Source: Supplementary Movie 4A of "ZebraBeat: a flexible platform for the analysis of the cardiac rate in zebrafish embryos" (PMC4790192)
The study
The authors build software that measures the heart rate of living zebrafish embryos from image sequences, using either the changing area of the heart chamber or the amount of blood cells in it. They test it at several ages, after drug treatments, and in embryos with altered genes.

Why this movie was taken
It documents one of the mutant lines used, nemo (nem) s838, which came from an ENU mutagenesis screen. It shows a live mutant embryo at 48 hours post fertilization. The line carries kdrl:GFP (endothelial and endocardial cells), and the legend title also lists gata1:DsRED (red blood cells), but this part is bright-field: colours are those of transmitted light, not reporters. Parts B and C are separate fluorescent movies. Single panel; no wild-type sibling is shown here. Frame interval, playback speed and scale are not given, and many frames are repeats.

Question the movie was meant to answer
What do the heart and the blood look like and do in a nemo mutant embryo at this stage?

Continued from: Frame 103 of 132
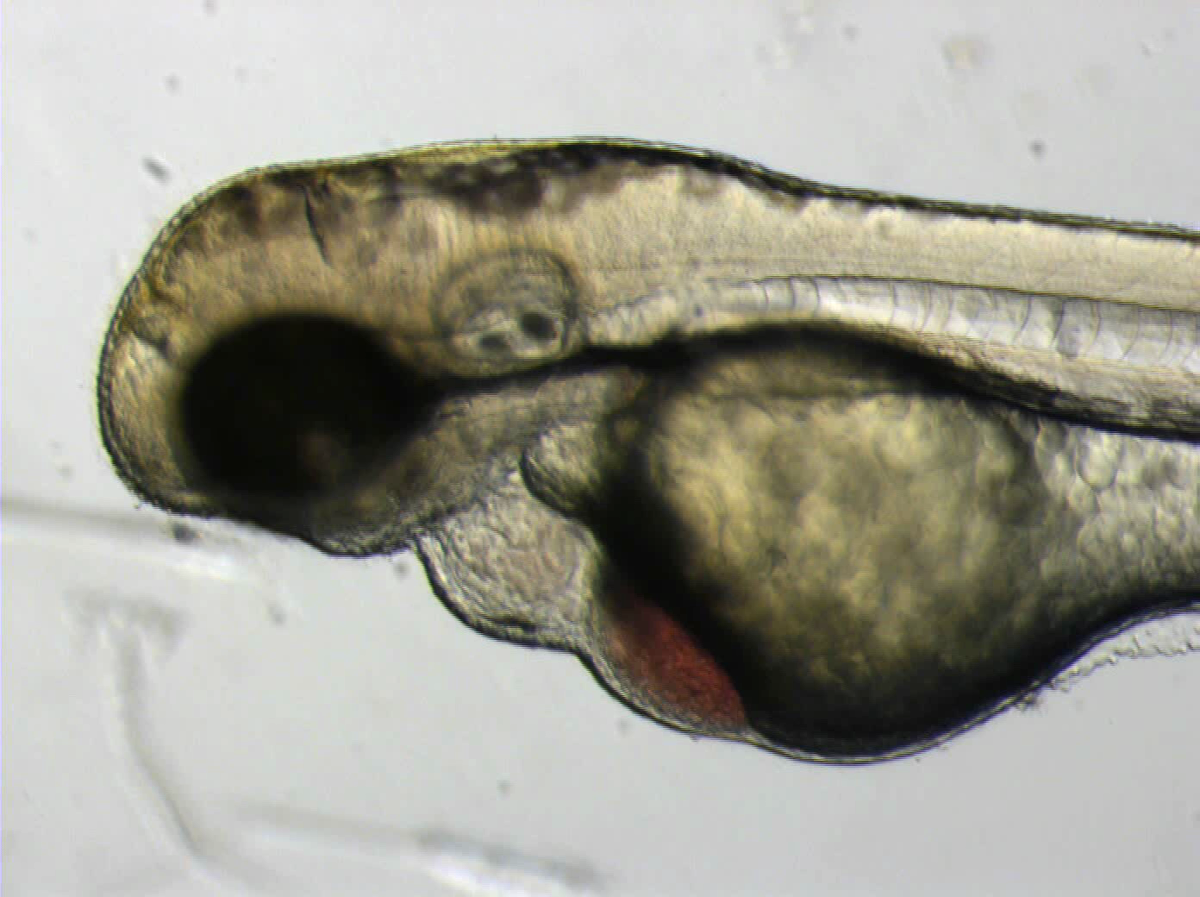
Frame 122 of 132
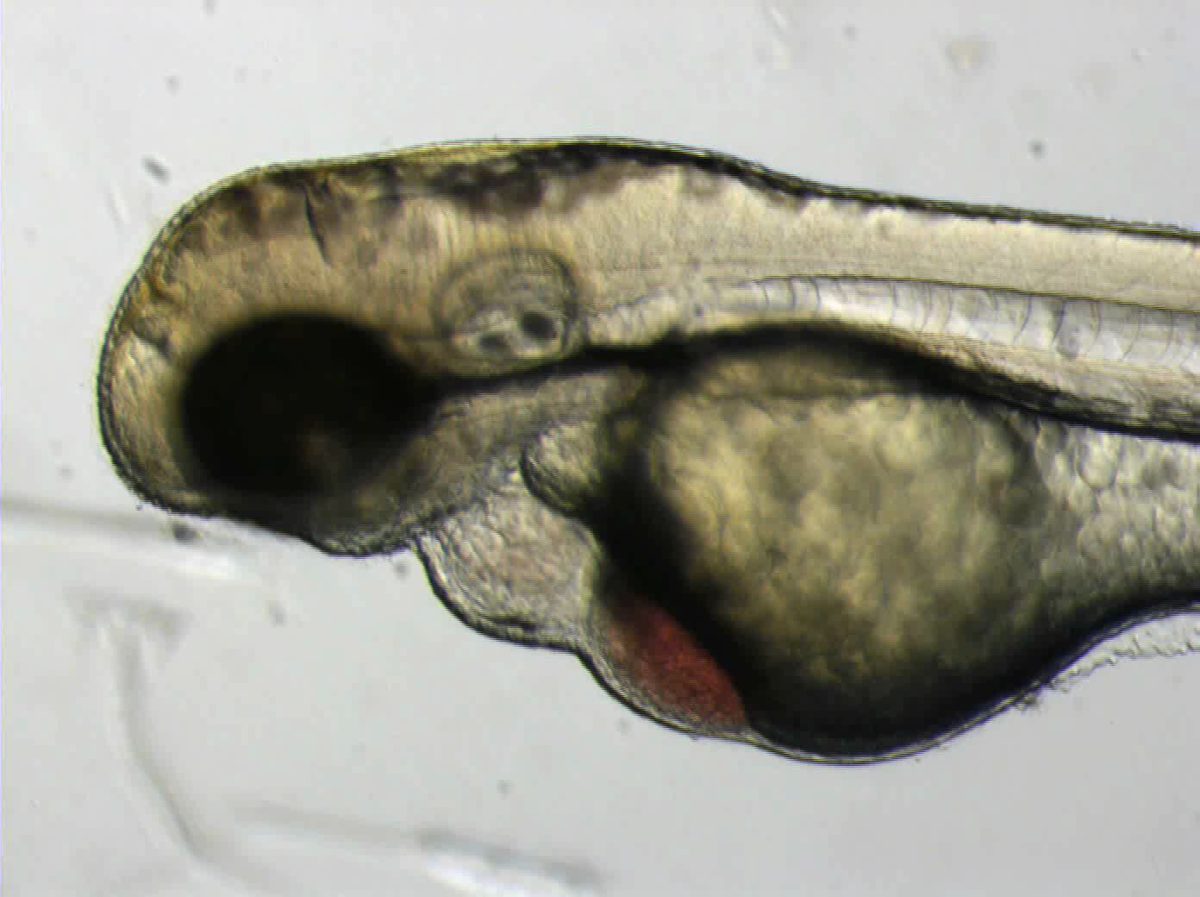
The nemo heart goes through another round of wall movement, and the blood beside it is pushed to and fro but not carried off. Within the pericardial sac, the tissue smooths into a paler mass, regains the curved edge facing the yolk, then loses that edge as the faintly tinted core returns in grainy tissue. The same states keep recurring while the ear holds still, so rhythmic myocardial contraction remains the best explanation. The core could be chamber wall drawn together or a few red cells in a chamber, so I cannot say which state is systole.

The red-cell pool follows the cycle. Its yolk-facing edge lies farthest toward the yolk when the sac wall is drawn in and the heart looks pale, then falls back by over a hundredth of the eye's diameter as the grain returns. No cells are seen streaming into the heart, and the pool's average extent hardly changes. The movie thus supports a beating heart that rocks its inflow without visible circulation. That fits weak strokes, or blood thrown back because it cannot leave forward, but the outflow is not resolved here.

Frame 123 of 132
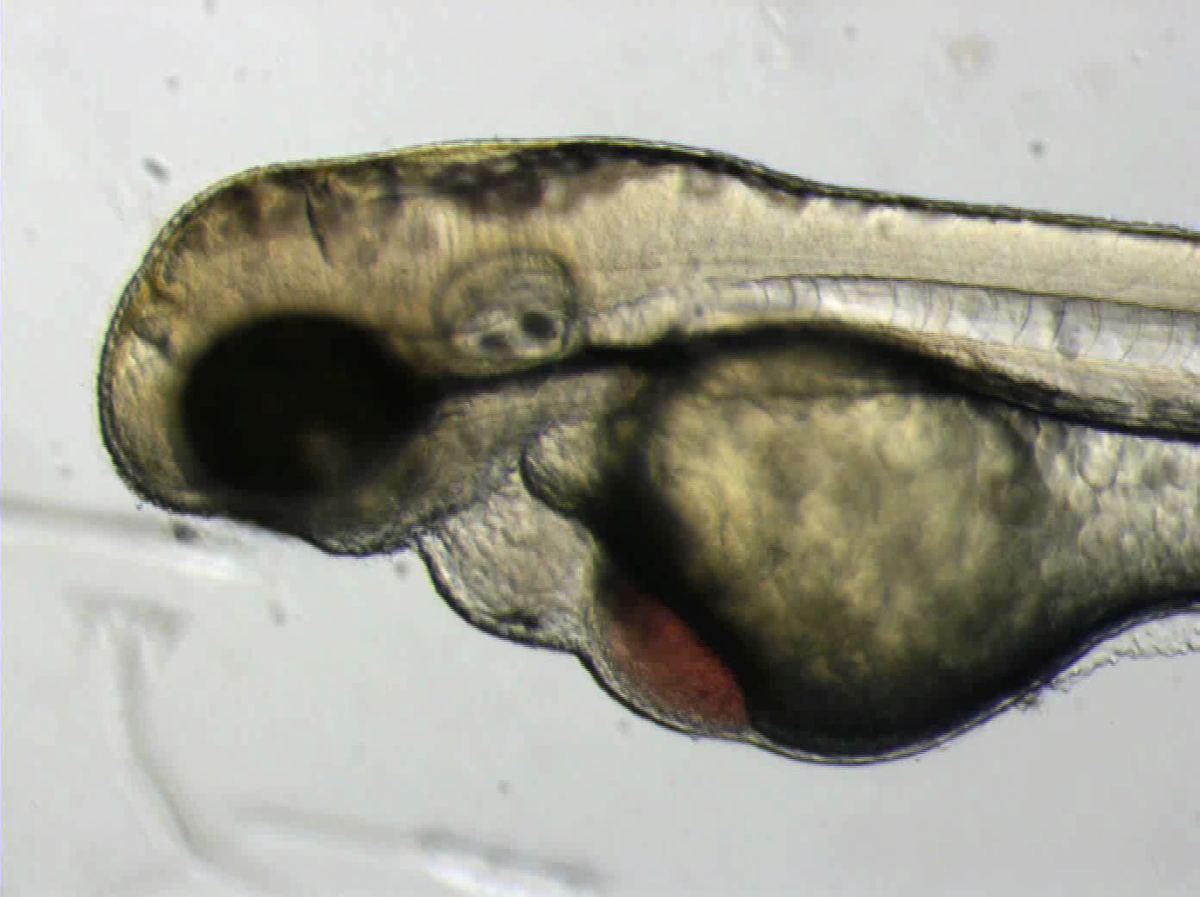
The heart makes a sharp, strong movement here, the largest single change of the sequence so far, and the blood pool moves with it. Within one frame step, the faintly tinted core in the pericardial sac fades into paler, more even grain, and the sac wall is drawn inward by more than a hundredth of the eye's diameter. The head shifts much less, so this is a local beat rather than a twitch of the whole embryo, and the change is too large and too local to be compression.

The red-cell pool swells toward the yolk at the same moment. Its yolk-facing edge advances by two to three hundredths of the eye's diameter, roughly twice the usual excursion, and its haemoglobin-dense area grows by several per cent. Blood pushed backward out of the heart into the inflow would produce this pairing of a paler heart and a fuller pool. A wall pulling the pool into a new shape would look similar, and no individual cells are seen crossing. Either way, the beat reaches the blood as a backward nudge, with no forward stream.

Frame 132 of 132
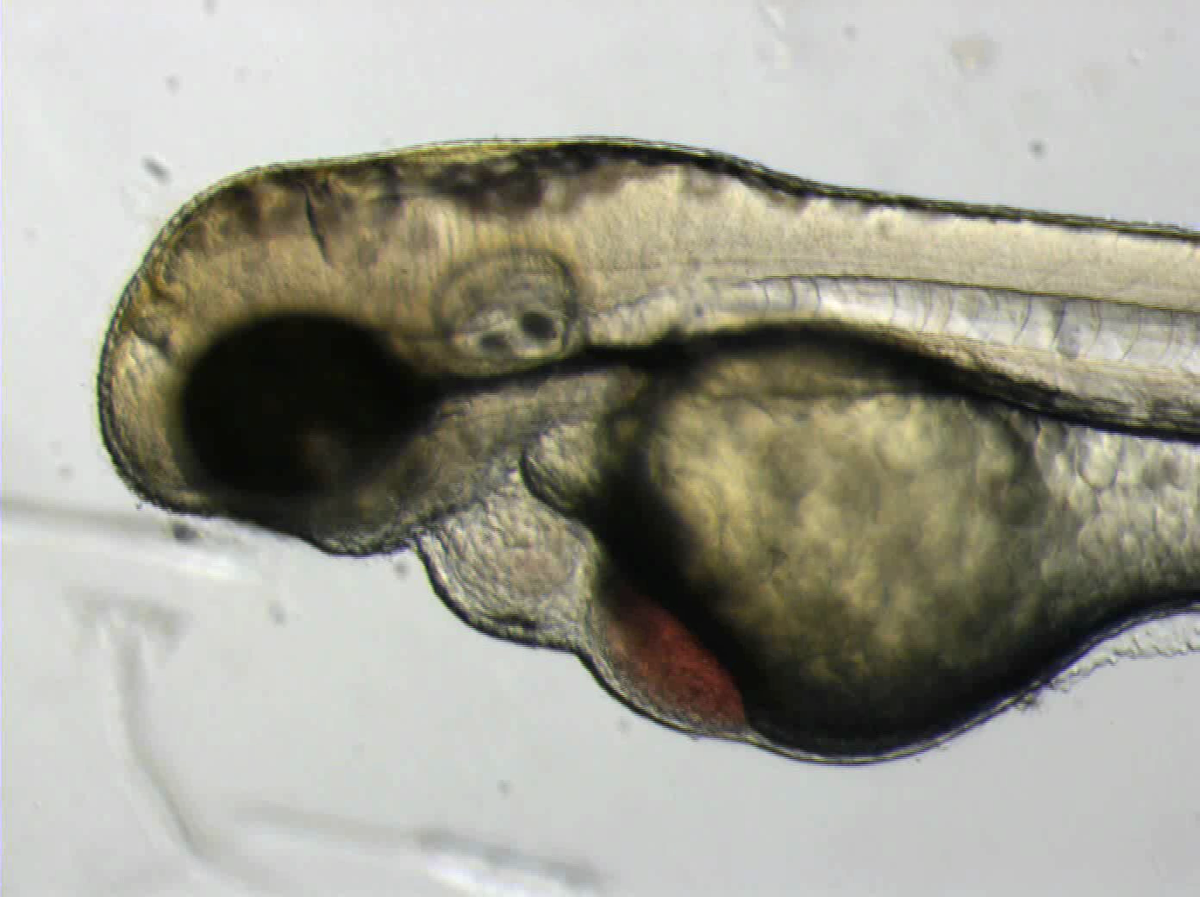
The nemo heart relaxes from its large movement as the movie ends, and still sends no visible blood onward. Within the pericardial sac, the paler, evenly textured tissue holds for a few repeated frames, then changes in one step to grainy tissue with a faintly tinted core and a curved edge facing the yolk, which persist to the last frame. The sac wall moves back outward with it, so the preceding paling was one half of a real beat.

The red-cell pool recoils at the same step. Its yolk-facing edge slips back toward the heart by about two hundredths of the eye's diameter, and its area shrinks again. The returning tint in the heart could be chamber wall or a few red cells drawn back in, but no cells are seen crossing.

Overall, this mutant makes haemoglobin-filled red cells and has a heart that beats repeatedly, yet the beat only rocks the pool at the inflow and yields no visible circulation. Feeble strokes or an obstructed forward path could be responsible; blood lying wholly outside the vessels fits less well.

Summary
The embryonic heart draws venous blood from the yolk and drives it onward by waves of myocardial contraction. In this nemo embryo that transport visibly fails. From frame 1 to 132, haemoglobin-filled red cells stay in one dense pool against the front underside of the yolk, at the inflow, and no stream enters or leaves it.

The heart itself beats. Within the bulging pericardial sac, tissue becomes a smooth, rimmed oval around frame 11, turns grainy by 16, and keeps alternating to the end, with its largest movement at 123 and recoil at 128. The file holds only about 27 distinct images, and the heart differs in every one while the head shows only slow, slight drift. The sac wall moves in and out with a cycle of roughly 13 file frames, about 2.7 distinct images. Sampling is so sparse that this may not be the true beat.

The pool rocks with the heart. When the sac wall is drawn in, the pool's yolk-facing edge advances by about a hundredth of the eye's diameter, then falls back; at 123 it advances more than twice as far. The oedema does not visibly progress, and the head, ear and notochord look well formed, as expected if diffusion supplies oxygen.

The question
The movie answers in large part. Red cells form and carry haemoglobin, but stay pooled at the inflow with no net change in frames 1, 16, 61 and 122. The heart lies in a bulging sac, holds little blood and contracts repeatedly, nudging the pool to and fro without forward flow. Companion fluorescent recordings of nemo embryos agree: kdrl:GFP-lined chambers visibly change shape with the beat, gata1:DsRed marks a few cells inside the heart, and a kdrl:GFP layer borders the pool. The bright-field movie cannot give the true rate, stroke strength or chamber identity, nor show the outflow. Without a sibling, attributing all this to the mutation is tentative.

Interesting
First, the pool swells as the sac wall draws in. This suggests blood thrown backward through an open inflow, though tugging of shared walls could contribute. In the companion gata1:DsRed recording, the labelled area in the heart shrinks as the pool's grows, which favours exchange. I am confident of the rocking, moderately so of the exchange. Tracking single DsRed cells at the inflow with fast imaging would test it.

Second, a beating heart that only rocks its blood may be facing a closed outflow or contracting too weakly. In the prkd2 mutant, a narrowed outflow tract causes backward flow from ventricle to atrium and loss of circulation (PMC7969590). Whether nemo resembles it is a guess; tracer injected into the heart, with kdrl:GFP imaging of the outflow, would decide.

Third, the head and trunk look well formed despite stalled blood, suggesting a mainly cardiovascular defect. Confidence is moderate, since no sibling is shown and the tail is out of view. Sibling comparison, and transplanting wild-type cardiac progenitors into mutants, would test whether the heart muscle is the primary site.

